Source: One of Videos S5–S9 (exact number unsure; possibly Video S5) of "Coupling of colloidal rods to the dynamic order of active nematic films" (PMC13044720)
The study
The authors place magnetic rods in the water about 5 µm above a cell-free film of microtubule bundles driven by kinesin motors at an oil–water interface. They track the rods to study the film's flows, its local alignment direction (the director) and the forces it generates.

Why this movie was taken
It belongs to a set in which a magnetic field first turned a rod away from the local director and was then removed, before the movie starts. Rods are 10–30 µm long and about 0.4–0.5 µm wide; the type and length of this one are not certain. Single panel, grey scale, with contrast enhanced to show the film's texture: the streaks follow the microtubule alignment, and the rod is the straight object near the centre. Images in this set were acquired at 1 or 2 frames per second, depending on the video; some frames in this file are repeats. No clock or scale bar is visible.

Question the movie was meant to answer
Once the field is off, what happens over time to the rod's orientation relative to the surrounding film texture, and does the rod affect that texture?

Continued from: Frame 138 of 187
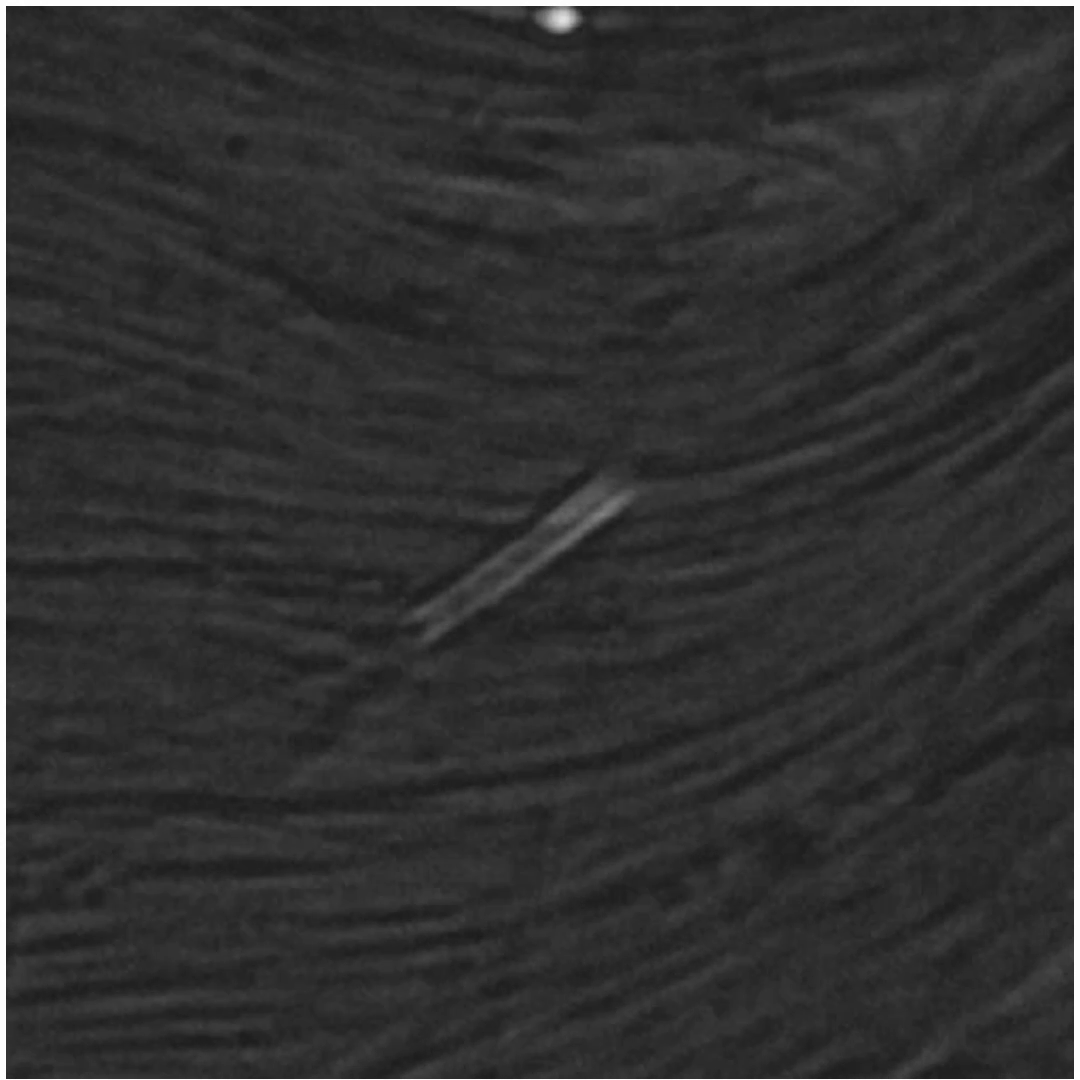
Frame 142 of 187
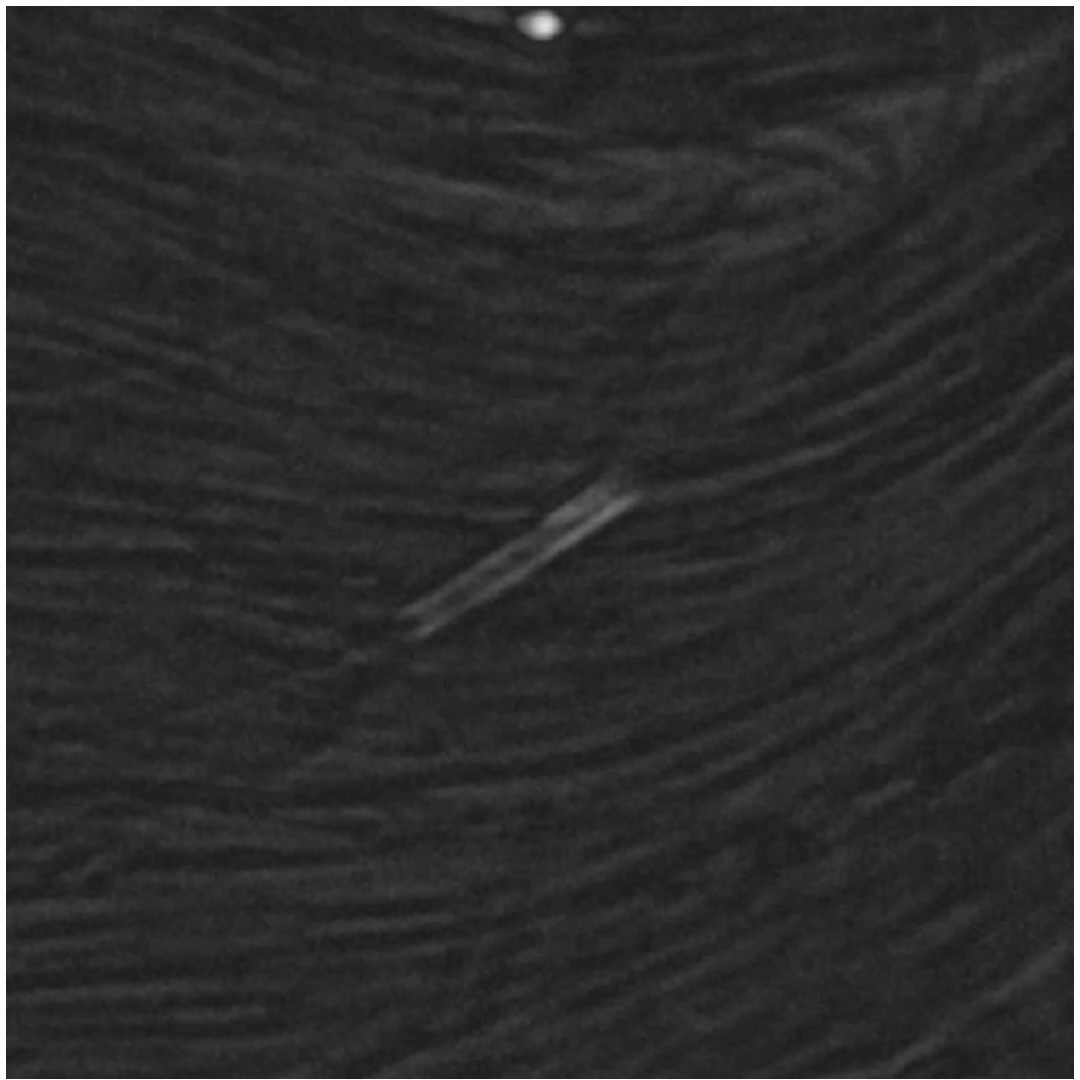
The rod relaxes briskly toward the microtubule alignment, turning almost 3° in about three new images. Its lower end lifts and its upper end dips slightly, while its centre stays fixed. Roughly 17° now remains to the bundles on the upward-curving side and about 24° to the surrounding film on average; because the bundles hold their slope, the rod does the closing. At nearly 1° per image this is at least as fast as any earlier stretch, although so few images leave the rate uncertain. A steady stretching flow should be turning the rod more slowly at this angle, so the burst points to some other torque or to a local change in flow. The bright particle keeps moving toward the flatter side and inward, so the water carrying it is still flowing, though perhaps not at the rod's height.

The kinked line beyond the lower tip fades and the streaks around it look more broken, but distant particles change appearance at the same moment, so focus explains this better than the film healing. Streaks still dip toward that line, and it remains steeper than the rod, so the film's bend is again not following the rod's turn.

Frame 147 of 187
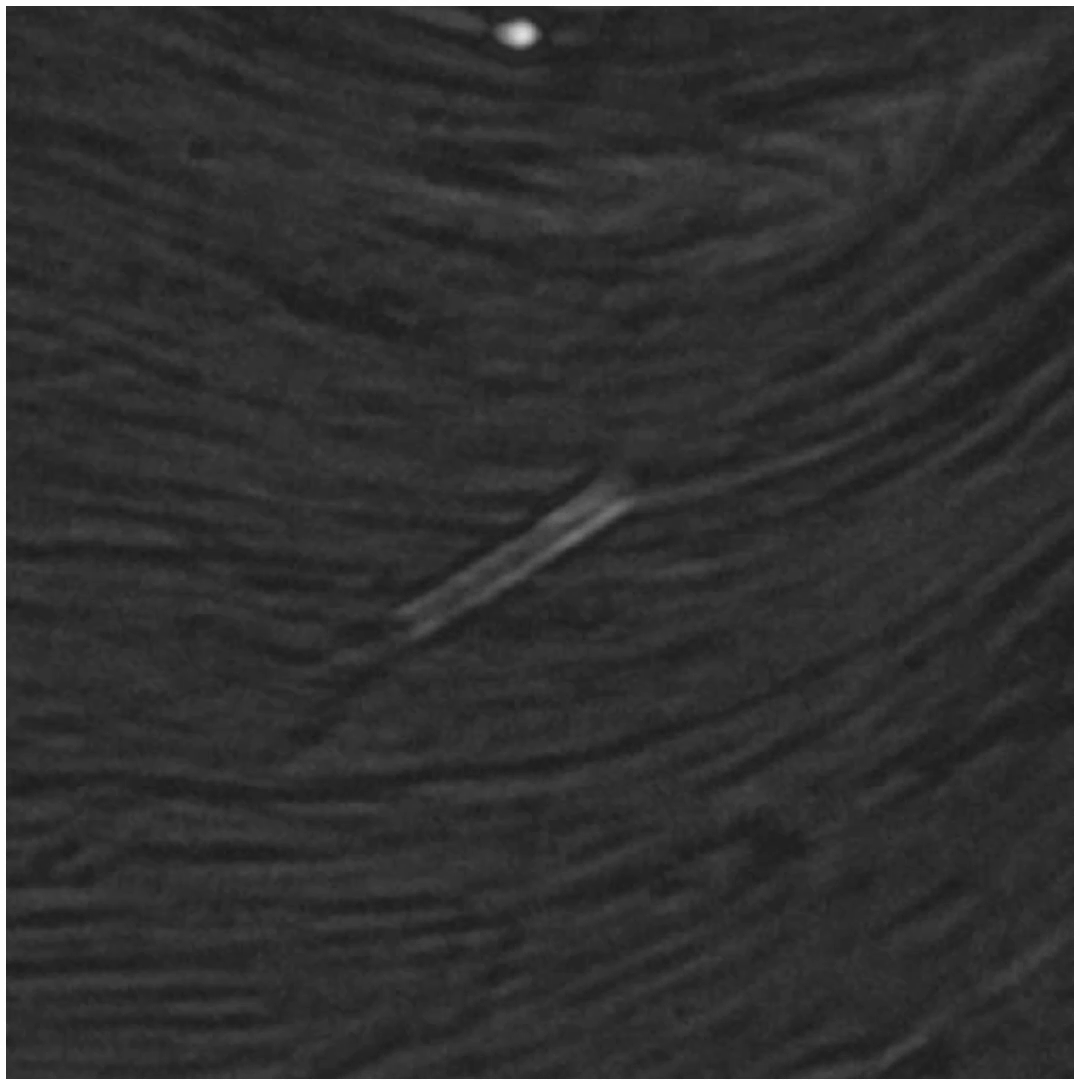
The rod is still relaxing toward the microtubule alignment, but only slightly: it turns about 1°, with its upper end dipping while the lower end stays almost still. Just over 15° remains to the bundles on the upward-curving side. Allowing for repeats, this covers about three new images, so the turn has probably slowed sharply. A steady stretching torque also weakens closer to alignment, but the angle has changed by only a degree or two, so geometry alone would not slow the rod this much.

The water has not stopped. The bright particle moves inward and toward the flatter side, and a small dark particle there drifts outward roughly along the bundles. If they sample the rod's layer, a general stop in flow is not the reason; the flow may have changed locally, or another torque may have faded.

The film keeps its bend. Dark patches on the flatter side appear abruptly as that particle comes into view, so focus explains them better than bundle loss. The kinked line beyond the lower tip remains some 10–15° steeper than the rod, so it still does not follow the rod's turn.

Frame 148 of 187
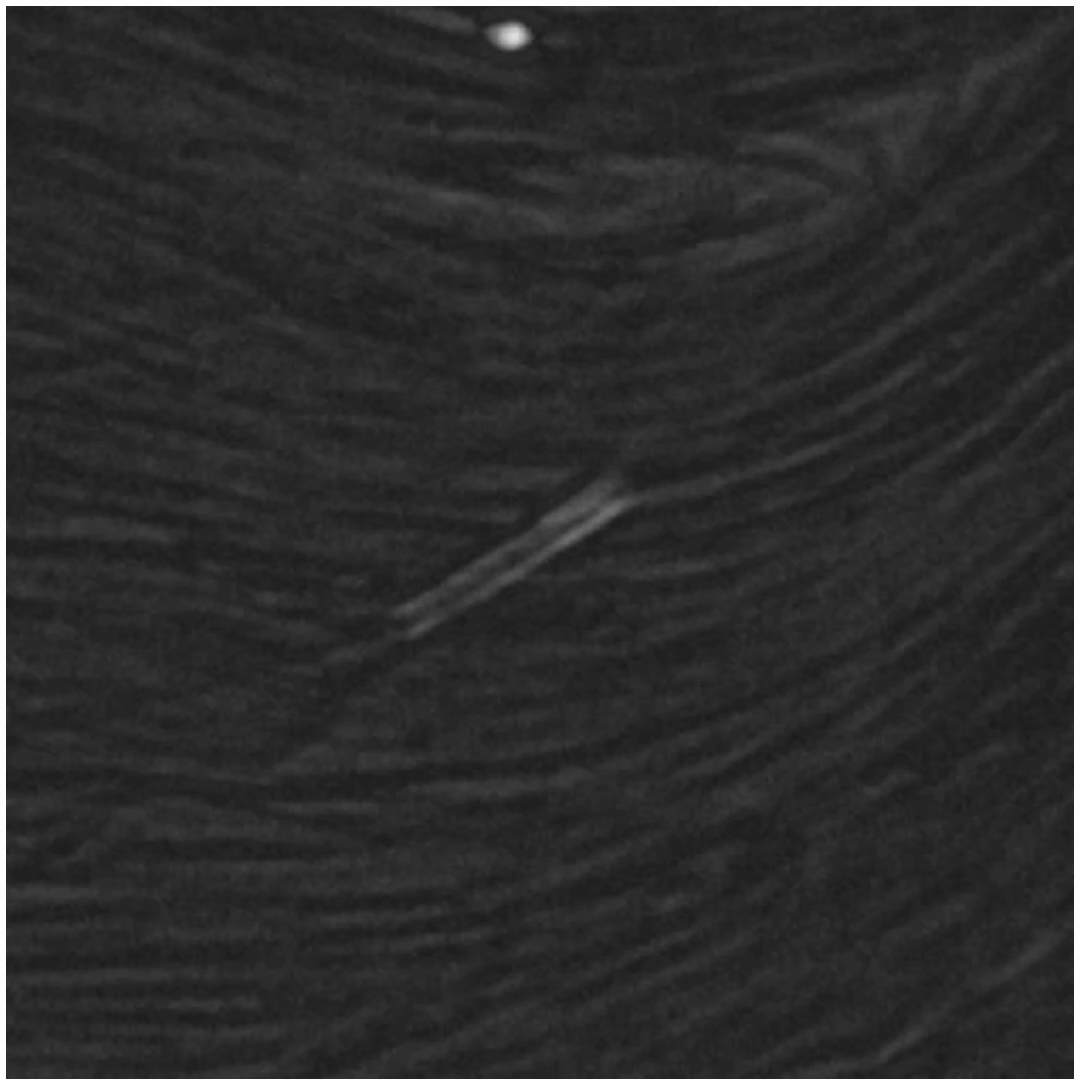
The rod makes at most a further 1° turn toward the microtubule alignment, too little to separate from measurement error, and just under 20° remains to the bundles on the upward-curving side. A single new image cannot show whether the torque is fading. The water is still moving, since the bright particle steps further toward the flatter side and slightly inward, though its height remains unknown.

The film shows no real rearrangement. The dark patches on the flatter side vanish as abruptly as they came, together with the small dark particle there, which supports a focus change over bundle loss. The kinked line beyond the lower tip fades with them, but streaks on either side still meet there at different slopes, so the bend persists. A short streak just beyond that tip rises toward the rod at a shallower angle than the rod itself, so bundles there are not simply aligned with it. The distant fold also persists.

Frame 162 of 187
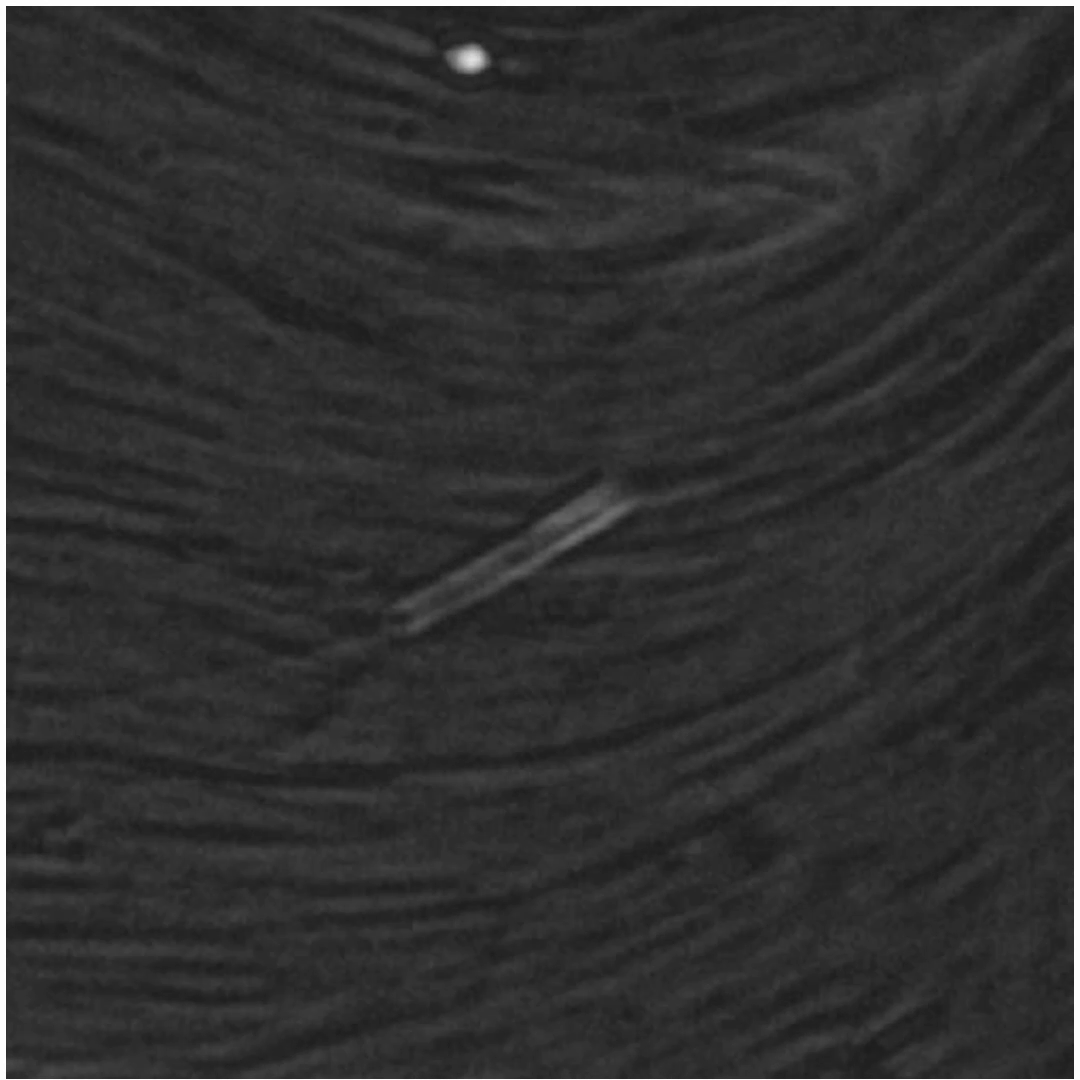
The rod is still relaxing toward the microtubule alignment but has slowed. It turns only about 2° about a nearly fixed centre, against roughly 6° over the preceding stretch of similar length, leaving 12–13° to the bundles on the upward-curving side and about 20° to the surrounding film. The repeats are regular enough for a drop this large to be real. Flow in the film has not stopped: bundles still close in on the rod from above and below, those beyond the upper tip slide strongly toward the flatter side, and the bright particle drifts the same way and inward. What has changed is the sense of rotation. The film around the rod now turns slightly against the rod's relaxation, as it did early in the movie, and the direction of fastest stretching lies well away from the bundles. Both would weaken the torque from the water. An elastic torque that fades near alignment could contribute as well.

The film has not straightened. Bundles on the flatter side still slope down into the steeper kinked line beyond the lower tip, then change direction, so this bend persists while the rod nears alignment. The distant fold also remains, making a broader pre-existing bend as plausible as a slowly relaxing rod imprint.

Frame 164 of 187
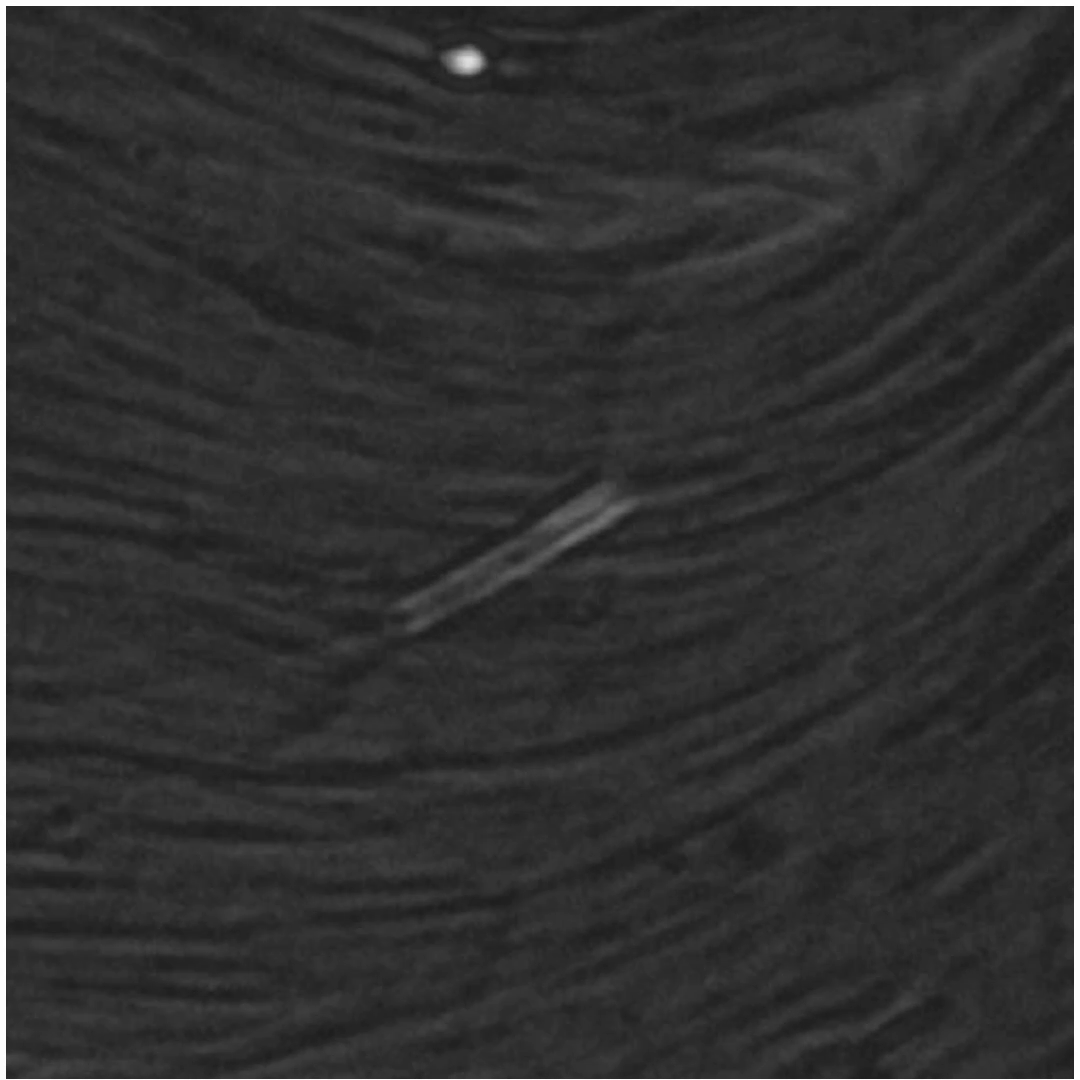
The rod does not measurably turn over this interval and keeps roughly 12–13° to the bundles on the upward-curving side. Only one newly acquired image separates these views, since the intermediate one repeats the first, so the pause fits the slowed relaxation but cannot show that the rod has settled at a fixed angle.

The water above the film still seems to be moving. The bright particle steps inward and toward the flatter side, and a small dark particle on that side shifts slightly outward, while one on the upward-curving side hardly moves. If they sample the rod's layer, the rod's near-standstill does not reflect a general stop in flow.

The microtubule film keeps its bend: bundles on the flatter side still slope down into the kinked line beyond the lower tip, which remains steeper than the rod. Small changes in streak contrast there are within the focus variation seen before, so the film shows neither healing nor a new imprint.

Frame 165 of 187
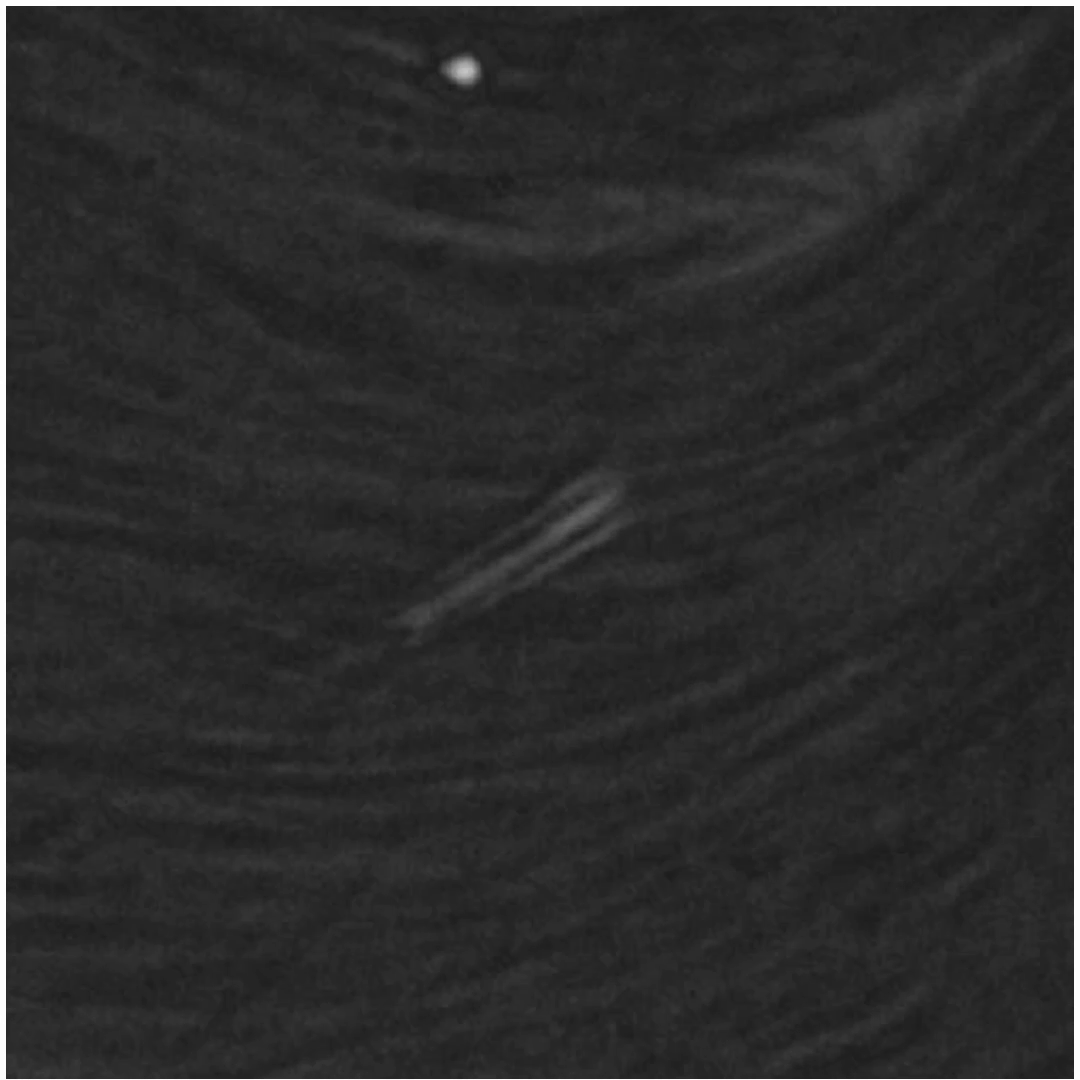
The rod shows no reliable turn in this single step and stays within 15° or so of the bundles on the upward-curving side. A shift of focus changes its outline from two lines to three fringes, so an apparent steepening of about 3° cannot be taken as rotation away from alignment. The fringes spread at the upper end but nearly merge at the lower one, which may mean the rod is slightly tilted in height. If so, its two ends would feel the film's flow differently, but one defocused view cannot establish this.

The bright particle jumps inward by several times its usual step, but bundles all around the rod jump the same way by the same amount. The view has shifted as the focus changed, so this step says nothing about flow in the water.

The microtubule streaks and the kinked line beyond the lower tip fade together with the general loss of contrast, which is no evidence that the film has healed. The distant fold, still visible, has not straightened, so the film's larger bend outlasts most of the rod's relaxation.

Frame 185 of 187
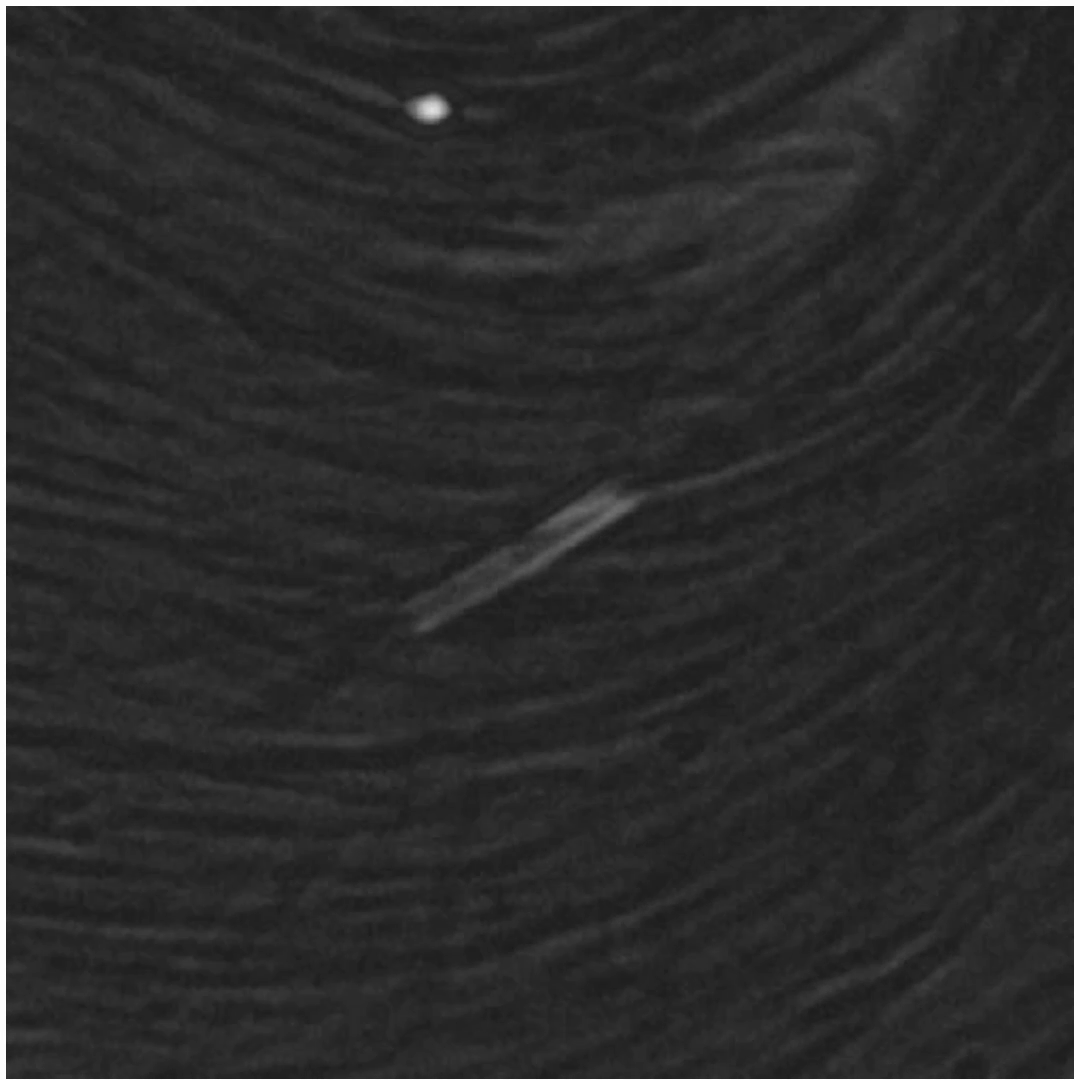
The rod has nearly stalled. It turns at most 1–2° across this whole interval, part of it while focus recovers, and stays about 12–13° from the bundles at its upper tip. Bundles on the flatter side dip by a further 2–3°, away from the rod, so the gap on that side widens to nearly 30°. The film's outward slide on the flatter side has almost ceased, while bundles still close in on the rod from above and below. The film around the rod also turns against its relaxation. On the measured film motion, the dragged water should now turn the rod little in either direction, so the stall does not require the motors to have stopped. Any elastic torque must be small here or balanced. The bright particle keeps moving inward, but its drift toward the flatter side is about half what it was, which fits the weakened outflow if it samples the rod's layer.

Farther up, the fold tightens and its outer flank steepens, so the film is still bending on its own. Near the rod, a bundle leading outward from the upper tip becomes visible over a growing length at its own shallower slope. Recovered focus explains part of this, so it does not prove the rod recruited it. While the view is defocused, a separate thin line appears well below the rod. It is offset from the kinked line and does not continue it, so it gives no support to a bend reaching far beyond the lower tip; the kinked line itself stays faint after the focus change.

